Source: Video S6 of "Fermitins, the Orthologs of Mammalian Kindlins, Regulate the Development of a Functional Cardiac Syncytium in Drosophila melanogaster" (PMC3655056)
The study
The authors use RNAi and a mutant to reduce Fermitin 1 and Fermitin 2, the fly orthologs of the integrin-binding protein Kindlin-2, and examine the structure and beating of the adult heart, a tube of paired cardiomyocytes in the abdomen.

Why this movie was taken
It is a control, w1118 crossed with UAS-Fit1 VDRC, carrying the RNAi construct without the Hand-Gal4 heart driver. Females aged 5-7 days were opened ventrally in artificial haemolymph and the exposed heart was filmed over segments A2 and A3. There is no fluorescent marker. This is a processed movie in a single panel: each greyscale frame was subtracted from the neighbouring one, so dark pixels mark a change (movement) since the previous frame and white means no change. Anything moving in the field can appear, not only heart. The authors compare pixel intensity in the upper left and lower right quarters. Representative 10 s sequence, 300 frames, about 0.03 s apart; no scale bar or printed clock.

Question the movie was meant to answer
When and where does movement occur in this heart, and how does its timing compare between different regions?

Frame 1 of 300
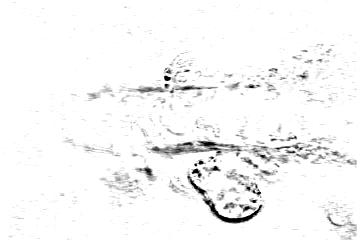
The heart is caught in mid-contraction: both long walls of the tube move toward the lumen in the same 0.03 s interval, so cardiomyocytes on opposite sides are shortening together over much of the exposed length. The unprocessed film of this heart (Video S5) confirms the direction. Here only places that brighten appear dark, so a moving body shows mainly the side it has just left or the side it is moving onto, not its whole outline.

The adult fly heart is a single-layered tube of paired cardiomyocytes whose circumferential myofibrils narrow the lumen and pump haemolymph. From other work, the beat is largely myogenic: pacemaker activity starts near an end of the tube, calcium enters each cell, and excitation passes between neighbours through gap junctions; nerves can also start retrograde beats in adults (work cited in PMC5362267). Integrin adhesions, which Fermitins help activate, anchor myofibrils to the membrane and matrix. Losing them could therefore disturb contraction or the mechanical and electrical coupling that keeps regions in step. This control carries the RNAi construct without its driver, so Fermitin levels should be normal and the movie sets the reference timing.

The quiet space between the walls is the lumen and the wall facing the viewer. The large rounded body beside one wall is probably fat body or a pericardial cell pulled passively by the heart. Its far edge is strong because this dark body is moving toward the heart, so the signal should not be read as stronger contraction.

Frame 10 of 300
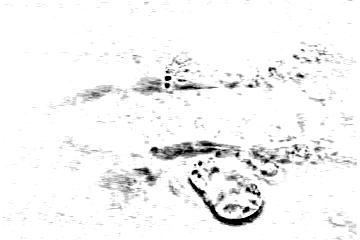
The cardiomyocytes complete most of one beat, rest, and start the next. The inward stroke in frame 1 gives way by frames 3-4 to outward relaxation, then motion fades, and in frames 6-7 the whole exposed heart is still. That pause is diastole, probably with calcium cleared from the cytoplasm and the wall held open by its elastic matrix and suspending muscles.

The next beat begins weakly in frame 8, when the heart wall and the tissue bound to it slide lengthwise toward one end before the tube narrows. In frame 9 both walls are drawn strongly inward, mainly toward that same end, and over the next 0.03 s the signal shifts toward the lumen as circumferential myofibrils go on shortening. Frame 10 closely repeats frame 1, giving a period near 0.3 s, about three beats per second.

The attached body's signal switches from its far edge to its heart-facing edge between the two phases, consistent with passive pulling and then recoil. The whole exposed length takes part within one or two frames, suggesting well-coupled excitation, although frame 9 hints that one end is slightly ahead.

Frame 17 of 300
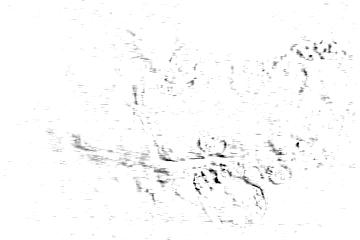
The cardiomyocytes finish this contraction, relax and rest, then begin to move again. In frame 11 the walls stop drawing inward, probably at peak shortening, but the heart does not stand still: tissue along the tube slides lengthwise, back from the end toward which it was pulled, while the attached body creeps the last little way toward the heart. The lengthwise pull is therefore released before the tube widens. In frames 12-13 the walls move outward and the body's signal switches to its heart-facing edge, so the heart is relaxing, probably as calcium is pumped back into the sarcoplasmic reticulum and crossbridges detach. By frames 15-16 the whole exposed heart is still, a second shared diastole.

Frame 17 shows weak motion nine frames after the similar onset in frame 8, fitting a regular pacemaker at a little over 3 beats per second. Again the wall slides lengthwise, and the wall beside the attached body also shifts slightly outward, while the opposite wall hardly moves sideways. This could be a small filling stretch as haemolymph arrives from a neighbouring segment, or a tilt of the tube as it is pulled along its axis.

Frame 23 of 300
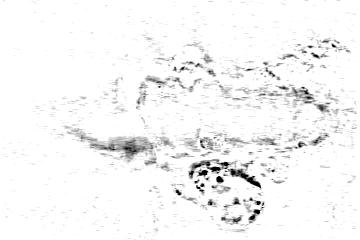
The cardiomyocytes complete another contraction and are relaxing by frame 23. In frame 18 both walls and the regions along them give strong signal within one 0.03 s step, strongest toward the end to which frame 17's slide was directed. Over the next step the wall signal moves toward the lumen and the attached body follows the wall, as expected when circumferential myofibrils shorten. Inward motion then ends around frames 20-21, near peak shortening, when crossbridge force probably balances wall stiffness; much of the movement left is tissue sliding back along the tube's axis.

In frames 22-23 the walls move back outward and the body's heart-facing edge lights up, marking relaxation. The body returns about as fast as it was towed in, so relaxation is not a slow drift; elastic recoil probably reopens the tube once crossbridges release.

The strong stroke recurs nine frames after the last, about 0.3 s, supporting a steady rhythm near 3.3 beats per second.

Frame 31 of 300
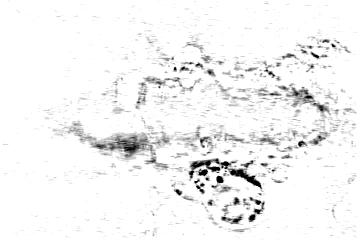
The cardiomyocytes rest, contract and begin relaxing again, in nearly the same sequence as the previous beat. By frame 24 the whole exposed heart is still, so no stretch of wall relaxes noticeably later than its neighbours.

In frame 26 the wall beside the attached body moves weakly, repeating frame 17 nine frames later: it slides lengthwise and shifts slightly outward before any shortening, so its more continuous signal does not mean that it contracts first. Within 0.03 s both walls move strongly inward, and in frame 28 the body is still being towed by the stroke.

By frames 30-31 wall motion lies nearer the midline and the body's heart-facing edge is strong, as expected for recoil from a narrowed tube. This contraction looks shorter than the others by almost exactly one frame, and the body makes an unusually large jump in frame 28. A missing camera frame is likelier than a hurried beat, so the period remains about 0.3 s, consistent with regular pacing and well-coupled cells.

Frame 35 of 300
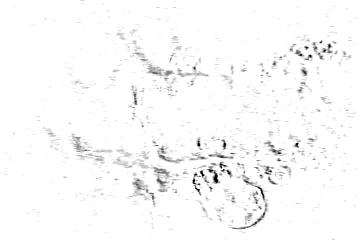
The cardiomyocytes finish relaxing, rest, and start the next beat. Outward recoil, strong in frame 31, has almost gone 0.03 s later along both walls and in the attached body, and in frames 33-34 the whole exposed heart is still. This abrupt, shared stop suggests the elastic wall quickly reaches its resting width.

In frame 35 both walls begin moving, nine recorded frames after the similar onset in frame 26, so the pacemaker is still firing about every 0.3 s. A small round cell or nucleus lying over the tube's ventral wall, just inside its edge, shows change mainly at its two ends along the tube's axis, so this first movement is mainly lengthwise, toward the end where the strokes look strongest. The wall it sits on also shifts slightly outward, so local shortening has not yet narrowed the tube there. A neighbouring segment beyond that end contracting slightly earlier may tug on this one and push haemolymph into it. Alternatively the ventral longitudinal muscle, a separate layer thought to be modified skeletal muscle (PMC10744189), may be shortening; these frames cannot separate the two.

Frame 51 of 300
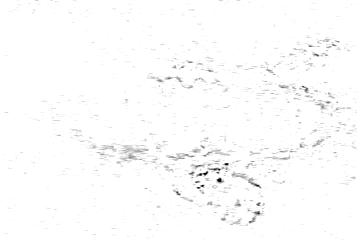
The cardiomyocytes complete one whole beat, begin another at frame 44, and have almost finished relaxing by frame 51. The first beat follows frame 35's onset: both walls draw inward in frames 36-37, recoil peaks in frame 40, and the heart is still in frames 42-43. Frame 44's onset comes nine frames after frame 35's but is much fainter, so the interval is probably slightly over nine frames.

The small round cell again changes at its two ends in frames 44-45, making lengthwise displacement a repeatable early part of the beat. The inward stroke is strongest in frame 46 and the attached body is still being towed in frame 47. In frame 48 inward motion is ending while cross-tube edges slide back along the axis, so the lengthwise pull is released first.

Recoil starts in frame 49 and peaks in frame 50, along both walls and round one end of the open chamber, then collapses within one frame. Crossbridges probably release almost together, letting the stretched matrix and suspending fibres reopen the tube. Weak residual motion in both walls shows no clear regional lag.

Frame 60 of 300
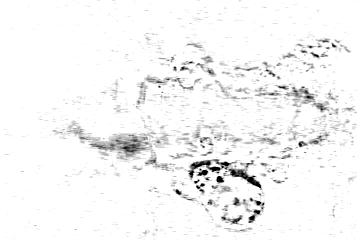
The cardiomyocytes rest, contract and are reopening the tube at frame 60. The whole exposed heart is still in frames 52-53. In frame 54 the small round cell again changes at its two ends, so the lengthwise tug precedes this stroke too. Within 0.03 s both walls move strongly inward, including widely separated regions, as expected if gap junctions excite them almost together.

By frame 57 the walls have nearly stopped narrowing while the attached body is still creeping toward the heart. The remaining motion is clearest in cross-tube edges toward one end of the chamber. Most of it is tissue sliding back along the axis as the lengthwise pull is released, so it is weak evidence that cells there shorten later.

Recoil is strong in frame 59, with wall signal displaced toward the midline and the body's heart-facing edge bright in motion, and it continues in frame 60. The main stroke in frame 55 falls 46 frames after the matching one in frame 9, which fits five beats of about 0.31 s and steady pacing.

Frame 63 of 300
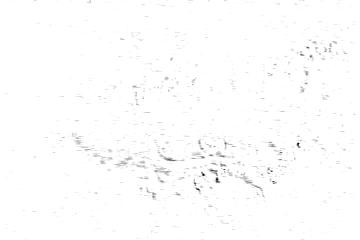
The cardiomyocytes finish reopening the tube, rest briefly and start another beat. Recoil, still strong in frame 60, is almost gone along both walls and in the attached body 0.03 s later. Relaxation therefore occupies between two and three frames and then stops abruptly, probably when the matrix and suspending fibres reach their resting length.

In frame 63 weak motion returns, nine frames after the onset in frame 54, so the pacemaker remains regular. The small round cell again changes at its two ends, and short edges lying across the tube's axis also move near both ends of the opposite wall. The lengthwise tug therefore spans the exposed chamber, fitting either earlier shortening of a neighbouring segment or ventral longitudinal muscle.

The wall beside the attached body moves more continuously than its opposite because it also shifts slightly outward, whereas a smooth wall sliding only along its own length gives little difference signal. The unequal motion is therefore not evidence that one wall is excited before the other.

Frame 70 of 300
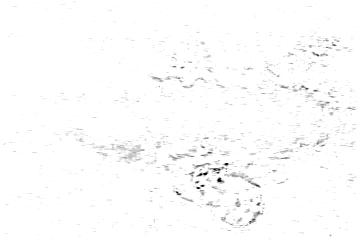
The cardiomyocytes complete another contraction and have almost finished reopening the tube by frame 70. Frame 63's faint motion becomes a strong stroke of both walls within 0.03 s. It grows over the next step as the walls draw inward and tow the attached body, and neither wall shows a measurable lead.

By frame 67 the body has nearly stopped, but short edges across the tube still move toward one end of the chamber. They are sliding back along the axis while the tube is still narrow, so they mark release of the lengthwise pull rather than late shortening of those cells.

Recoil builds through frames 68-69, then collapses; frame 70 still moves slightly more than frame 61 did nine frames earlier, so the period is a little over nine frames. Lengthwise motion thus has its own cycle: it begins before the tube narrows, grows during the stroke, and starts to reverse near peak shortening, before the walls widen. A neighbouring segment that contracts and relaxes a little ahead of this one would produce that order, as would ventral longitudinal muscle with its own timing.

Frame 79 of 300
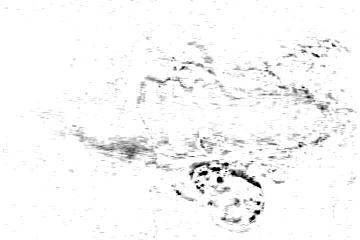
The cardiomyocytes rest, complete another beat and are reopening the tube at frame 79. The whole exposed heart is still in frames 71-72, and by frame 73 lengthwise displacement has returned: the small round cell changes at its two ends, as do cross-tube edges in both walls. Both walls then draw inward strongly in frames 74-75, towing the attached body.

In frame 76 the walls stop narrowing, but cross-tube edges toward one end keep moving, and they move more strongly in frame 77 as recoil begins elsewhere. This late motion is a repeatable feature. Its direction is along the axis, back from the end toward which the tissue was pulled, so it fits a neighbouring segment relaxing first better than delayed shortening of those cells.

By frame 79 the moving walls outline a wider chamber, consistent with elastic reopening. Recoil is clearly stronger than in frame 70, nine frames earlier, so the period is slightly over nine frames, just above 0.3 s, rather than exactly nine.

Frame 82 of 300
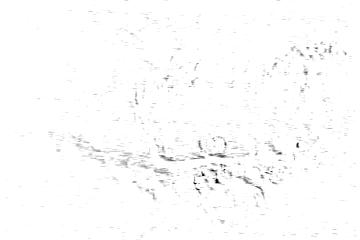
The cardiomyocytes finish reopening the tube, rest for about 0.07 s, and begin another beat. Recoil was still strong in frame 79, but by frame 80 both walls and the attached body are almost still, so again no region visibly relaxes late.

Frame 82 shows the weak early phase: the small round cell changes at its two ends, cross-tube edges shift slightly along the opposite wall, and the wall beside the body moves more continuously. That wall and the heart-facing part of the body shift slightly outward as well as lengthwise. A neighbouring segment that contracts earlier could both tug this one lengthwise and push haemolymph into it, which would favour that explanation over ventral longitudinal muscle. The outward shift is small and clear in only one wall, however, so a tilt of the tube is also possible.

From the onset in frame 8 to that in frame 82, eight intervals average about 9.3 frames, or 0.31 s, consistent with regular pacing.

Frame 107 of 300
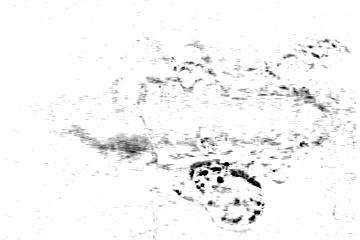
The cardiomyocytes complete two further beats with the same sequence, then contract again and are still reopening the tube at frame 107. Strokes are strongest in frames 84 and 93, each followed by recoil and a short rest in frames 90 and 99-100, and none is missed or weakened. In frame 101 the wall beside the attached body moves weakly, and the small round cell changes at its two ends, repeating frame 82's early lengthwise tug. The body again shifts slightly outward on its heart-facing side, so a small filling stretch remains possible.

In frames 102-103 both walls move strongly inward, towing the body, which is still moving in frame 104. Cross-tube edges toward one end move in frames 104-105 as tissue slides back along the axis, just before the body starts back toward its resting place.

Recoil peaks around frame 106 and persists in 107, so relaxation spans two to three frames. Frame 107 resembles frame 98 but moves more strongly, while frame 101's onset is stronger than frame 82's. Together these bracket the period between 9 and 9.5 frames, just over 0.3 s.

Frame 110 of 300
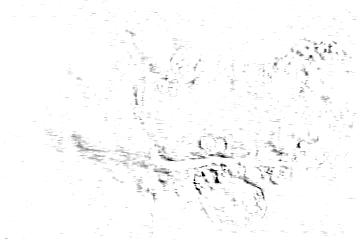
The cardiomyocytes reach diastole abruptly and then begin another beat. Recoil is still strong in frame 107, but 0.03 s later both walls and the attached body are almost still. Relaxation again ends together across the exposed heart, as expected if crossbridges have released and the elastic wall has reached its resting width.

By frame 110 the early lengthwise tug has returned. The small round cell changes at its two ends, a cross-tube edge moves near one end of the opposite wall, and the rest of that wall is quiet. The attached body changes mainly at its end and along slanted parts of its heart-facing edge, as expected for sliding along the axis. The wall beside it is also displaced slightly outward, by nearly as much as it slides, while the opposite wall is not. The small filling stretch I proposed therefore remains possible, as does a slight tilt of the tube.

Frame 110 comes nine frames after the similar phase in frame 101. Eleven onset intervals since frame 8 average about 9.3 frames, 0.31 s, so pacing remains regular.

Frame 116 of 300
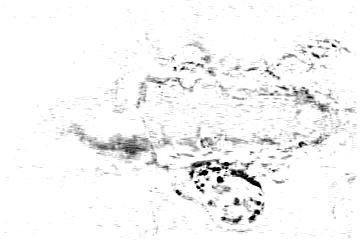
The cardiomyocytes complete another contraction and are reopening the tube at frame 116, and the two ends of the exposed heart are slightly out of step. In frame 111 strong inward movement is concentrated toward one end, in both walls, while the other end gives weaker, scattered signal that extends further along the walls in frame 112. In frames 113-114 cross-tube edges toward that second end stay active, but this later signal is mostly tissue sliding back along the axis rather than continued narrowing.

Inward movement along the tube is later at the second end by roughly half a frame, 10-20 ms. This order would fit excitation spreading through gap junctions from the end toward which the tissue is first pulled. The offset is shorter than one sampling step, however, and passive pulling between neighbouring cells could contribute.

Recoil strengthens in frame 115 and continues at both ends in 116, while the attached body springs back. This matches frames 106-107 nine frames earlier, so the rhythm remains steady.

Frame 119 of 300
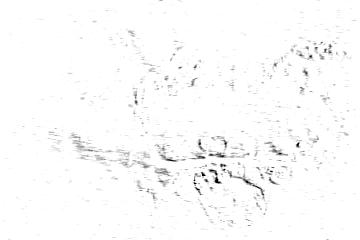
The cardiomyocytes end relaxation abruptly, rest briefly and enter the next beat. Recoil was strong along the whole exposed heart in frame 116, but 0.03 s later both walls, both ends of the tube and the attached body are almost still. The slight offset between ends seen in contraction therefore does not appear in how this relaxation finishes.

By frame 119 the early weak phase is back: the small round cell changes at its two ends and cross-tube edges shift, while most of the opposite wall is quiet. Tissue near both ends moves already, and in the same direction along the axis, so the exposed heart is sliding as a unit. The wall beside the body also gives a thin, continuous signal parallel to the axis, which pure lengthwise sliding would hardly produce. That wall shifts slightly outward, so it is not yet shortening; incoming haemolymph may be stretching it, or the pull along the axis may tilt the tube.

Twelve onset intervals since frame 8 average about 9.3 frames, as regular pacing predicts.

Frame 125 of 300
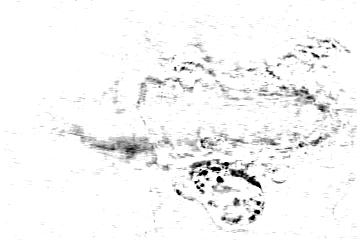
The cardiomyocytes contract again and are reopening the tube by frame 125, and the slight lag between the two ends of the exposed heart recurs. In frame 120 the strong inward stroke is concentrated in both walls toward one end, while the other end gives only scattered signal. In frame 121 the stroke extends along the wall beside the attached body. In frames 122-123 cross-tube edges toward the second end slide back along the axis, just as the body begins its return.

This repeats the order of frames 111-112 nine frames later, so the lag is less likely to be a sampling accident. It fits excitation passing from cell to cell along the tube, though the shift is under one 0.03 s frame and passive pulling could still contribute.

Recoil appears at both ends in frame 124 and continues in 125. Relaxation looks more nearly simultaneous than contraction, perhaps because the shared elastic matrix reopens the tube as a unit.

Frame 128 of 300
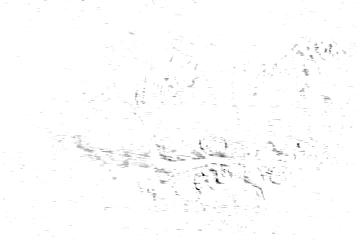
The cardiomyocytes end relaxation together, rest briefly and begin another beat. Recoil is strong along both walls in frame 125 and almost gone in frame 126; the little motion left toward one end is too close to background to count as late relaxation.

By frame 128 the early phase is back. The wall beside the attached body slides lengthwise and slightly outward along much of its length while the opposite wall is mostly quiet, and the small round cell again changes at its two ends. Inside the body, droplet-like granules move mainly in the heart-facing part, whereas its far edge is almost still. The wall is therefore probably dragging the tissue bound to it before the rest of the body follows, a shear that elastic attachments would allow. The granules could be lipid droplets of fat body or the vacuoles of a pericardial nephrocyte, so the body's identity stays open.

This onset comes nine frames after the last, so pacing remains regular at just over 0.3 s. It does not show which end leads.

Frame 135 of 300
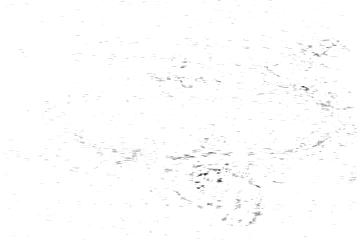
The cardiomyocytes complete another contraction and have almost finished reopening the tube at frame 135. The lag between ends recurs for a third consecutive beat: in frame 129 the inward stroke is concentrated in both walls toward one end, it extends along the wall beside the attached body in frame 130, and in frame 131 it reaches the other end while fading at the first. This repeatability favours conduction through gap junctions, although one end could still be pulling the other.

The body's far edge, still in frame 128, moves strongly in frame 129, supporting the shear I proposed: heart-bound tissue is tugged first and the rest follows.

Recoil is under way at both ends in frame 133. The moving walls lie farther apart through frame 134 and, by frame 135, leave only a faint outline near their starting width. The elastic wall therefore probably returns to the same resting length each beat. Near-stillness comes nine frames after frame 126, so pacing remains regular.

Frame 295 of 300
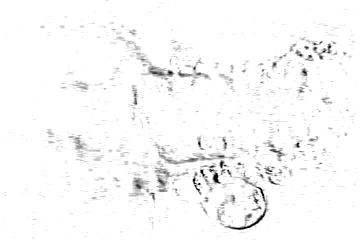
The cardiomyocytes have completed sixteen more beats since frame 135, none missed, and are starting the next at frame 295. The beat has slowed slightly: intervals lengthen from about 9.3 frames to about 9.9, or 0.31 to 0.33 s. The time the attached body stays drawn in remains about 4.3 frames, 0.14 s, and its travel does not shrink, so contraction is neither slower nor visibly weaker. The extra time falls mainly in the rest between beats, as expected if the pacemaker takes slightly longer to reach threshold.

Frame 295 belongs to the early phase, with the inward stroke only just beginning. The wall slides lengthwise toward the end where the stroke was concentrated in frames 111, 120 and 129, and both walls give their clearest signal there, so the spatial order has not obviously run down.

The small round cell changes at both ends, and the heart-bound granules in the attached body mostly at edges lying across the axis. The body is being towed obliquely, mainly toward the leading end at this moment. This lengthwise pull means some movement at the trailing end may be passive rather than delayed excitation.

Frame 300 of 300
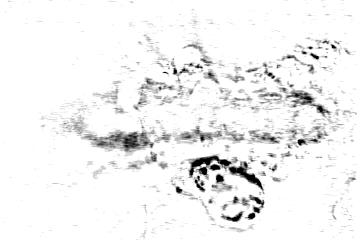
The cardiomyocytes complete one more contraction and are reopening the tube as the recording ends. Strong inward movement follows frame 295's onset in frame 296, concentrated in both walls toward the leading end. It extends along the wall beside the attached body in frame 297. By frame 298 what remains is mainly cross-tube edges sliding back along the axis, clearest toward the other end. This repeats the order of earlier beats, so the slight lag between ends persists late in the recording. It fits gap-junction conduction, with passive pulling still possible.

Recoil begins in frame 299 and is strong at both ends in frame 300, where the walls lie much closer together than at onset, evidence of substantial shortening. The body springs back away from the heart less than 0.1 s after being towed in.

Seventeen beats separate the strokes of frames 129-130 and 296, about 9.8 frames or 0.33 s each, slightly slower than the 9.3 frames of the first four seconds. Rhythm, order and recoil otherwise look stable, as expected with normal Fermitin, though a control alone cannot show that Fermitin maintains them.

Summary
Paired cardiomyocytes form a tube that narrows when their circumferential myofibrils shorten. An internal pacemaker probably triggers each beat and gap junctions spread it; neither is visible here. Every beat repeats one sequence. Heart-bound tissue first slides lengthwise toward one end, with a slight outward shift of one wall (frames 35, 119). About 0.03 s later both walls are drawn inward for about two frames. Near peak shortening the tissue slides back along the axis while the tube is still narrow (frames 57, 76, 113). Then the walls recoil outward over two to three frames (frames 79, 300) and the heart rests. Recoil is as fast as the stroke and probably reflects crossbridge release and elastic reopening by matrix and suspending muscles. The attached body, fat body or a pericardial cell, is towed in and springs back.

The heart begins 31 beats after the one already under way in frame 1, with none missed. The period lengthens from about 9.3 frames (0.31 s) over the first 4 s to about 9.9 (0.33 s) in the last third. The body stays drawn in for about 0.14 s per beat throughout, so the extra time lies in rest. One short beat near frame 28 is probably a missing camera frame.

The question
The movie answers this well for movement, less well for excitation. Both walls move in every beat, inward and then outward, separated by rest, about 3.1 times per second (3.2 slowing to 3.0). The whole exposed length is active within one or two frames. The inward stroke starts toward one end and reaches the other roughly half a frame, 10-20 ms, later (frames 111-112, 120-121, 129-131, 296-297). The upper left quarter leads the lower right by about 0.3 frame, 10 ms, and a w1118 control movie from the same study gives a similar 0.4 frame. Relaxation is more nearly simultaneous and ends together (frames 108, 117, 126). Regions are thus closely coupled. Later movement at the second end is mostly lengthwise return, not late contraction. Movement alone cannot separate delayed activation from passive pulling, and the towed body supplies about half the signal in the lower right quarter. A control alone cannot show Fermitin's role.

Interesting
1. The heart slides lengthwise before it narrows, toward the end that contracts first, and slides back before it widens. A neighbouring segment beyond that end, contracting and relaxing slightly earlier, would explain the direction, the timing and the slight outward shift. Ventral longitudinal muscle, a separate layer thought to be modified skeletal muscle (PMC10744189), is the alternative. I am confident of the movement, moderately inclined to the first cause. Filming more segments with a calcium reporter in cardiomyocytes and longitudinal muscle would separate these.

2. Contraction sweeps along the tube, but relaxation stops almost everywhere at once. Shared elastic matrix might synchronise reopening even if excitation is sequential. My confidence is good for the pattern, low for the mechanism. Faster imaging of calcium and wall position, with matrix or suspending muscles weakened, would test it.

3. Beat period lengthens by about 6%, mainly through longer rest. Pacemaker drift, temperature or declining condition after dissection could explain it. The pause itself may also reflect the opened preparation, since intact flies pause at full diastolic width only occasionally (PMC5362267). Confidence in the slowing is good, but it comes from one heart. Longer, temperature-controlled recordings of several hearts, opened and intact, would test the cause.

